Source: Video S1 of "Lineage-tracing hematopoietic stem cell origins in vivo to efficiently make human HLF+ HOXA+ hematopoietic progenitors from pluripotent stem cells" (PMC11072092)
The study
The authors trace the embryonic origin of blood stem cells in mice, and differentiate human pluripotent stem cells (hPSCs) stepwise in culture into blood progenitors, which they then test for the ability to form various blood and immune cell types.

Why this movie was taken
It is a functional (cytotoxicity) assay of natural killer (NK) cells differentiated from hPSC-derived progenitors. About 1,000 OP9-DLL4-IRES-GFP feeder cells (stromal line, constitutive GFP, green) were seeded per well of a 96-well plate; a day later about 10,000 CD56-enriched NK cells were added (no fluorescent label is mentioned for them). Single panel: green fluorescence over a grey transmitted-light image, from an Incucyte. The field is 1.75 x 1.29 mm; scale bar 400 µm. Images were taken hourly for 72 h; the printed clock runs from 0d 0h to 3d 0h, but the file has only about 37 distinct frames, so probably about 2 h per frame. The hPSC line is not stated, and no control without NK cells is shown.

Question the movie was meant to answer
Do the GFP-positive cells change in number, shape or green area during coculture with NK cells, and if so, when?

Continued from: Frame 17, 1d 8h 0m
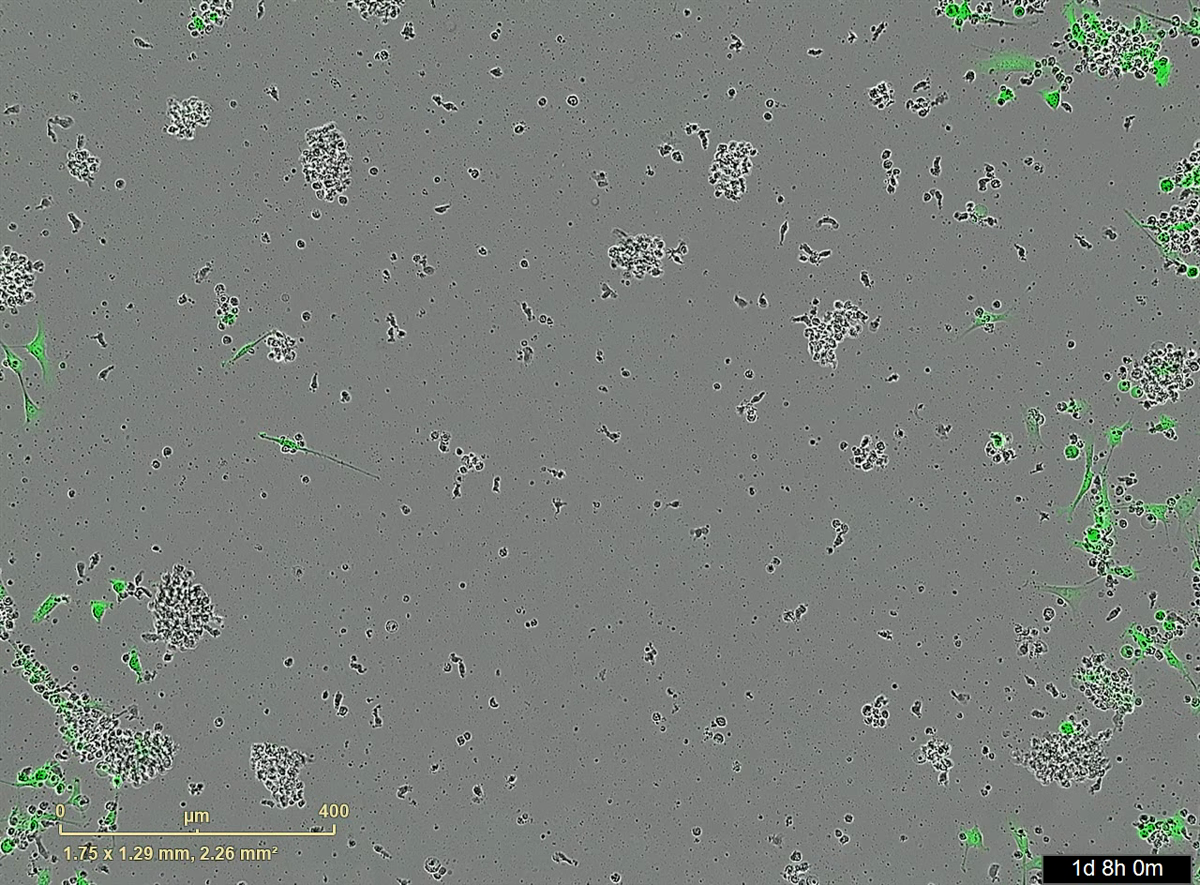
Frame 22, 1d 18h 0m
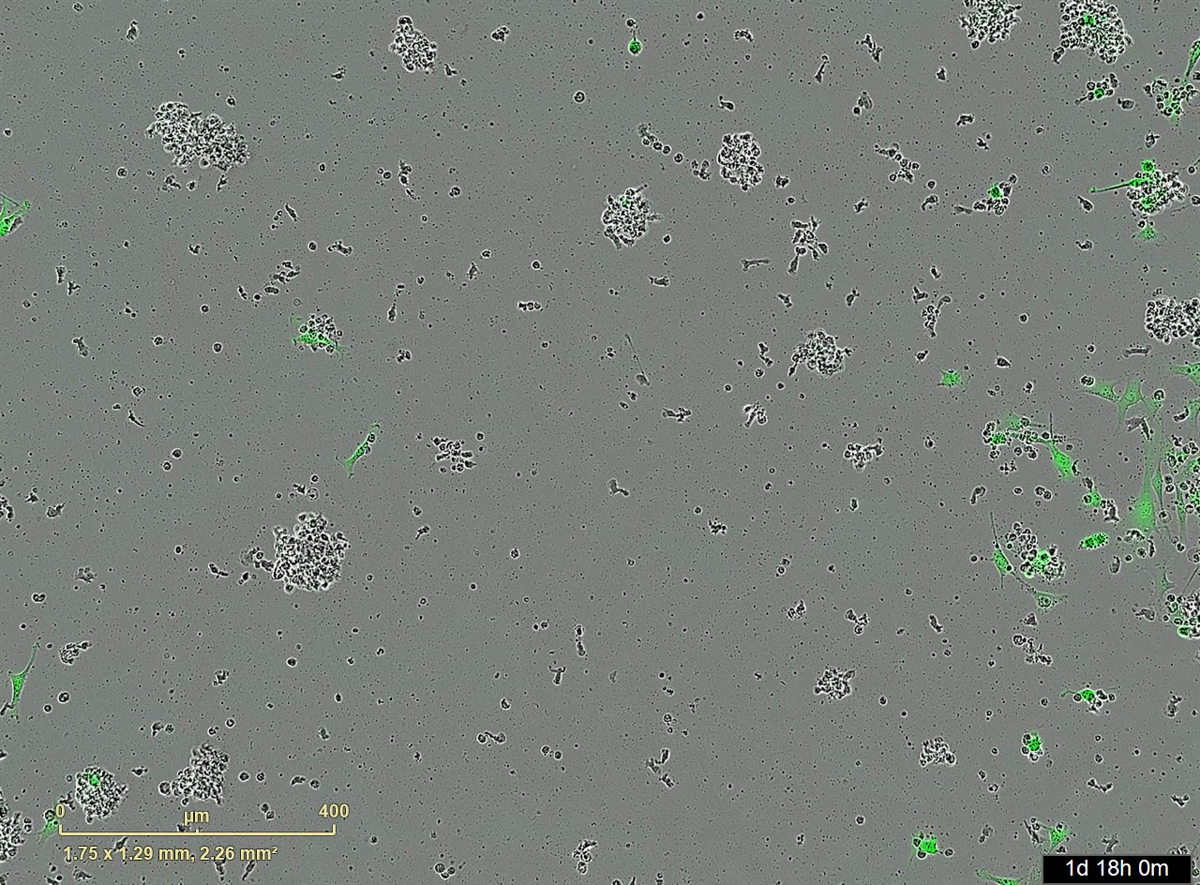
NK cells have nearly cleared the left side, while OP9-DLL4 feeders at the right edge still hold their ground. At lower left, the mixed mass shrank toward the field edge over about eight hours. Mostly unlabelled clumps and a few GFP-positive cells now remain, consistent with killing and leakage, though drift out of view contributes. At upper right, spread feeders lasted several hours before the clumps there lost most of their GFP.

In the right-hand group, small cells packed around thin feeders, yet broad, interlinked feeders later occupied nearby ground. Survivors probably respread or migrated in, and division could help. A compact, knobbly GFP body beside them suggests that losses continue.

Left of centre, what is probably one feeder shortened, then elongated again, supporting reversible contraction. The two large lower-right clumps vanished within about two hours, too abruptly to read as killing; dispersal or drift is likelier. Two upper-left clumps probably fused.

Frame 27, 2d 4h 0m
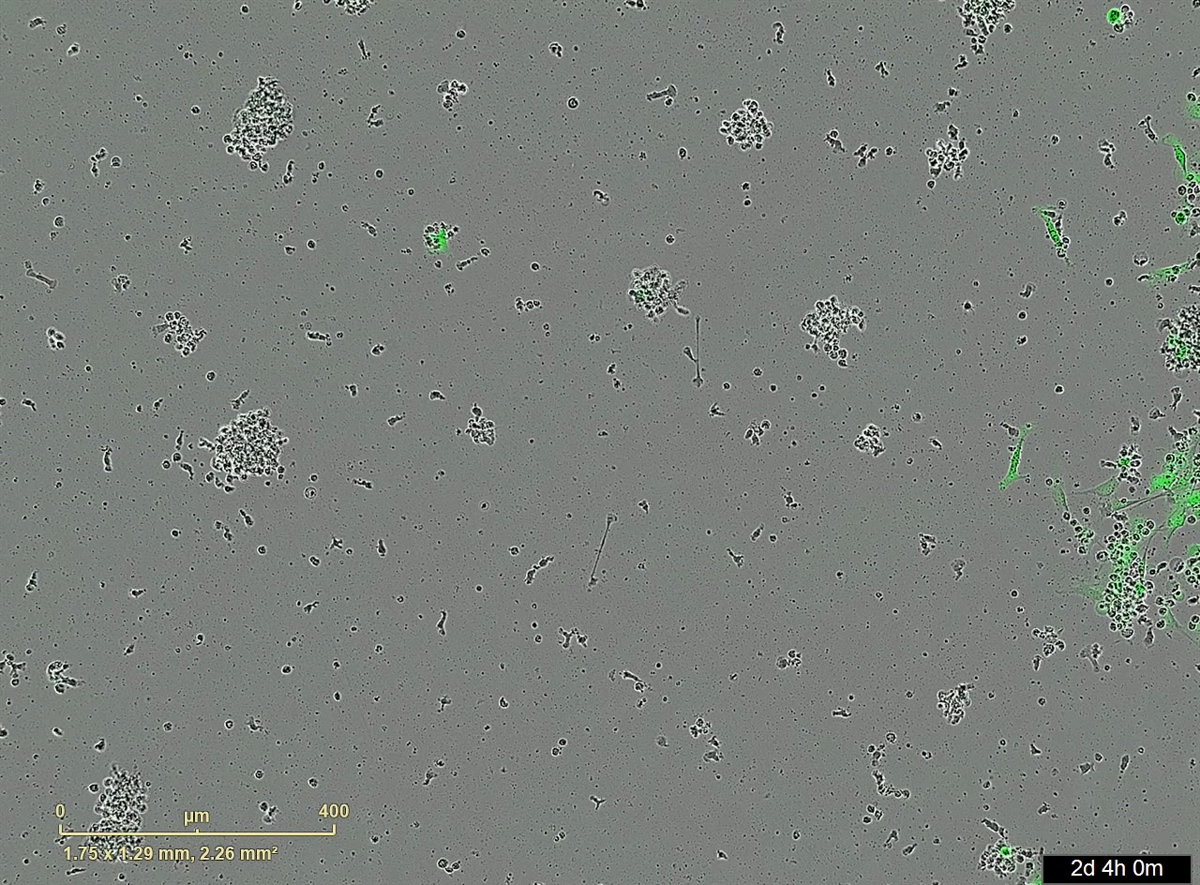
NK cells are converging on the last sizeable feeder refuge while picking off stragglers elsewhere. At the right edge, broad, interlinked OP9-DLL4 cells progressively narrowed as round small cells accumulated among them. A dense crowd now covers dim GFP sheets, although some bright, spread feeders persist, so killing there is underway but unfinished. A nearby clump moved up and rightward over several hours, carried rounded GFP bodies at its rim, and probably fused with another at the field edge. NK motility, drift or both could move it.

Left of centre, two feeders repeatedly shortened and re-extended for about six hours. One then gave way to an unlabelled cluster within two hours, while the other is now compact among small cells. Reversible contraction therefore did not ensure survival; sublethal hits may have accumulated, though this movie cannot show that.

Most isolated GFP bodies at lower right are gone, consistent with leakage or detachment. At right, a probably single feeder migrated and elongated despite attached small cells, so susceptibility remains uneven.

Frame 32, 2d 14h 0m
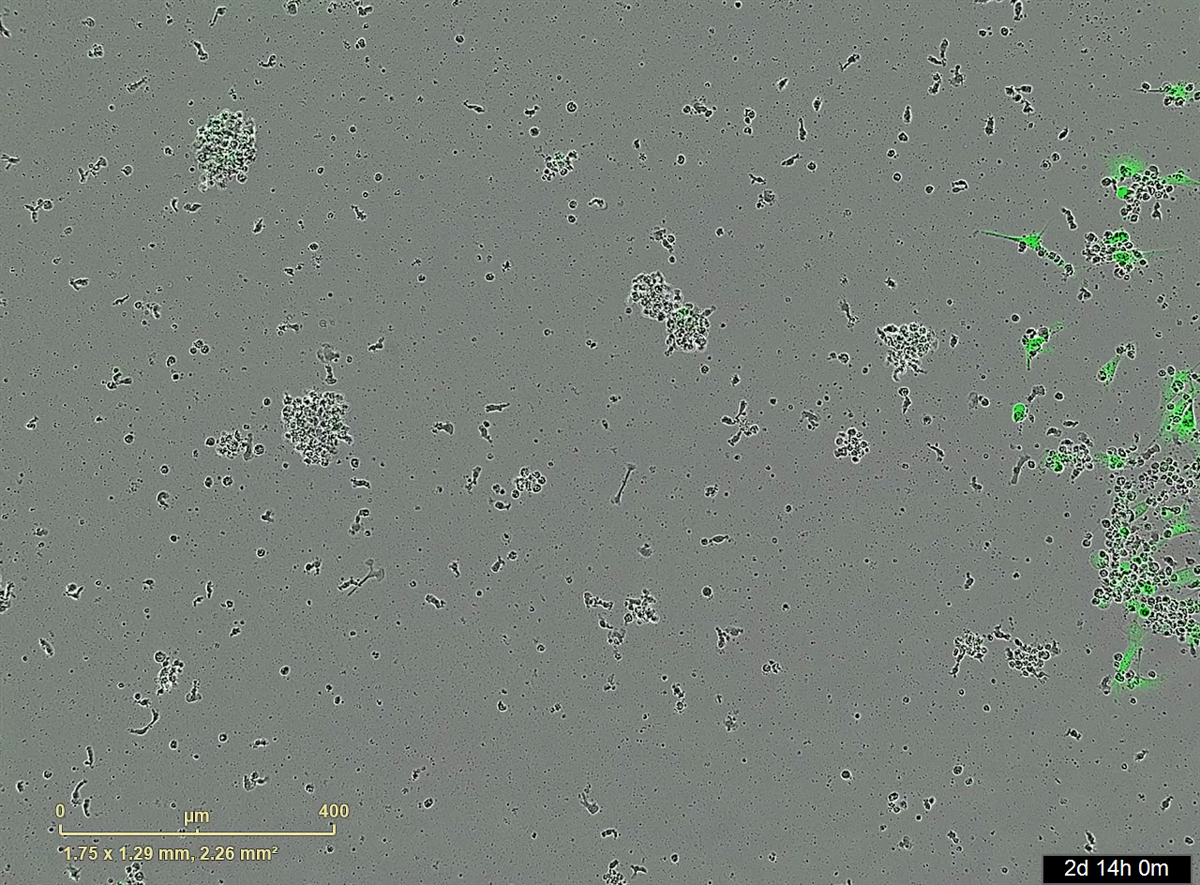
Surviving OP9-DLL4 feeders briefly regained ground from the right edge before NK-associated clumps began to overwhelm them again. Between 2d 4h and 2d 12h GFP-positive area on the right more than doubled, most of all in the upper part, as feeders extended from the edge into bare ground and formed an elongated chain with small cells attached. Migration from beyond the edge and respreading probably explain this; division could add to it. By 2d 14h about a third of that area was gone: the chain gave way to separate clumps holding compact GFP bodies, plus one feeder with a long process, suggesting contraction under attack, though cells also moved.

Below, round small cells have packed into a dense crowd, where continuous GFP sheets are reduced to patches. They probably accumulate by recruitment and retention; proliferation is possible but untested here. Broad, spread feeders still border the crowd, so clearance is incomplete.

The compact feeder left of centre elongated once more, shortened among small cells, then left an unlabelled cluster, so its compact state at 2d 4h was not yet terminal. The lone migrating feeder at right probably shortened, re-extended and became two knobbly GFP bodies, with mostly unlabelled cells there two hours later. Leakage fits both losses, though detachment remains possible.

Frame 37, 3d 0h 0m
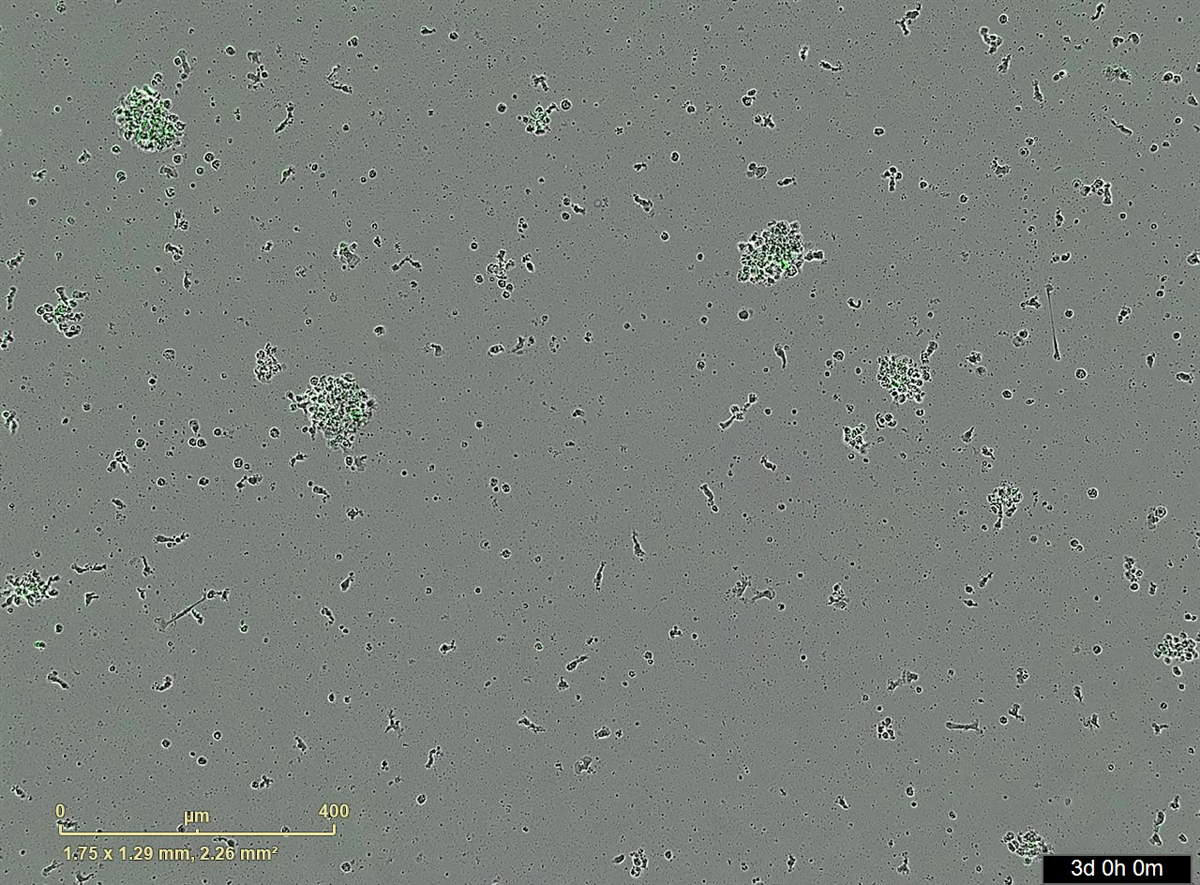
The last feeder refuge has collapsed, and no spread GFP-positive OP9-DLL4 cell remains in view. By 2d 16h the broad feeders and processes at the right edge had largely contracted into knobbly bodies among small cells. One thin feeder was still extended beside the crowd at 2d 18h but was gone two hours later. The remaining GFP then sat mainly in rounded bodies at clump rims, some pale and swollen, and these too disappeared, fitting contraction followed by membrane failure and leakage.

The dense right-edge crowd had mostly left view by 2d 20h, so dispersal or drift contributed to the clearance. NK cells probably persist as the many single and clumped small cells, mixed with debris. Faint GFP speckle in old clumps could be trapped remnants, autofluorescence or display scaling, not recovery. Long, thin unlabelled cells of unknown identity also remain.

Overall, feeder loss was rapid at first, then prolonged and patchy, and finally near-complete here; without an NK-free control, NK killing remains the likeliest cause.

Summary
NK cells probably remove OP9-DLL4 feeders by contact: a target contracts, often blebs, then loses its GFP as its membrane fails or it detaches. At 0 h most feeders were spread in a loose layer, though a few knobbly bodies suggested early death or prior stress. Within 2 h many feeders retracted, cutting the ground covered by flat cells by about 40%, and by 4 h many compact GFP-filled bodies had gone.

From about 4 to 10 h, loss was slow and patchy. A second wave between 10 and 14 h began in the middle and then spread across the field. Small unlabelled cells, probably NK cells mixed with debris, clumped around targets, and these clumps lost GFP, merged or moved. Survivors crawled, re-extended and perhaps divided. By 18 h the middle was sparse; by 1d 8h feeders remained mainly near the left and right margins. The left was nearly cleared by 1d 18h. At the right edge feeders regained ground between 2d 4h and 2d 12h, then collapsed by 2d 20h. At 3d 0h no spread GFP-positive feeder remained in view. Preformed perforin and granzymes could explain the early speed, but the movie cannot identify the pathway.

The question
Yes: the number, spreading and area of GFP-positive cells all fall during coculture, though not steadily. GFP-positive area (at one fixed threshold) was about 9.6% of the field at 0 h, 7.2% at 4 h, 6.0% at 10 h, 3.8% at 14 h, 2.0% at 1d 0h, 1.3% at 1d 8h, 0.5% at 2d 4h, 0.8% at 2d 12h and under 0.1% from 2d 20h. The 2 h frame reads lower (4.9%), probably in part because GFP looks dim there; flat-cell cover, judged without GFP, fell steeply from 0 to 2 h, then held until 10 h. Shape changes from flat or spindle-shaped to rounded and knobbly, sometimes reversibly.

The movie clearly answers whether and when feeders change. It only partly supports NK killing as the cause: there is no NK-free control or death marker, and drift contributes to clearance.

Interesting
1. Feeder loss comes in waves (0 to 2 h, 10 to 14 h, 2d 14h to 2d 20h), with slower stretches between and a brief feeder re-advance at the right edge from 2d 4h to 2d 12h. Local NK density, uneven susceptibility or NK exhaustion could explain this. Mixed pathways could too: primary human NK cells kill an adherent cancer line quickly by lytic granules but slowly by Fas ligand, often after several contacts (PMC5216932). I am confident of the pattern here, not the cause. Label NK cells, image whole wells, block perforin or Fas ligand, and add fresh NK cells or fresh feeders midway.

2. Some feeders touching small cells shorten and re-extend for hours before disappearing (left of centre, 1d 2h to 2d 10h). They may survive sublethal hits that accumulate, as shown for cytotoxic T cells on tumour cells (PMC8410835), or simply be migrating. Confidence is moderate, because two-hour sampling limits tracking. Image every few minutes with caspase and membrane-integrity reporters, with and without NK cells.

3. A few long, thin unlabelled cells remain at 3d 0h. They could be feeders with low or lost GFP, which would make GFP area overstate killing, or another cell type in the NK preparation. Confidence in their identity is low. Stain for mouse and human markers, CD56 and viability.

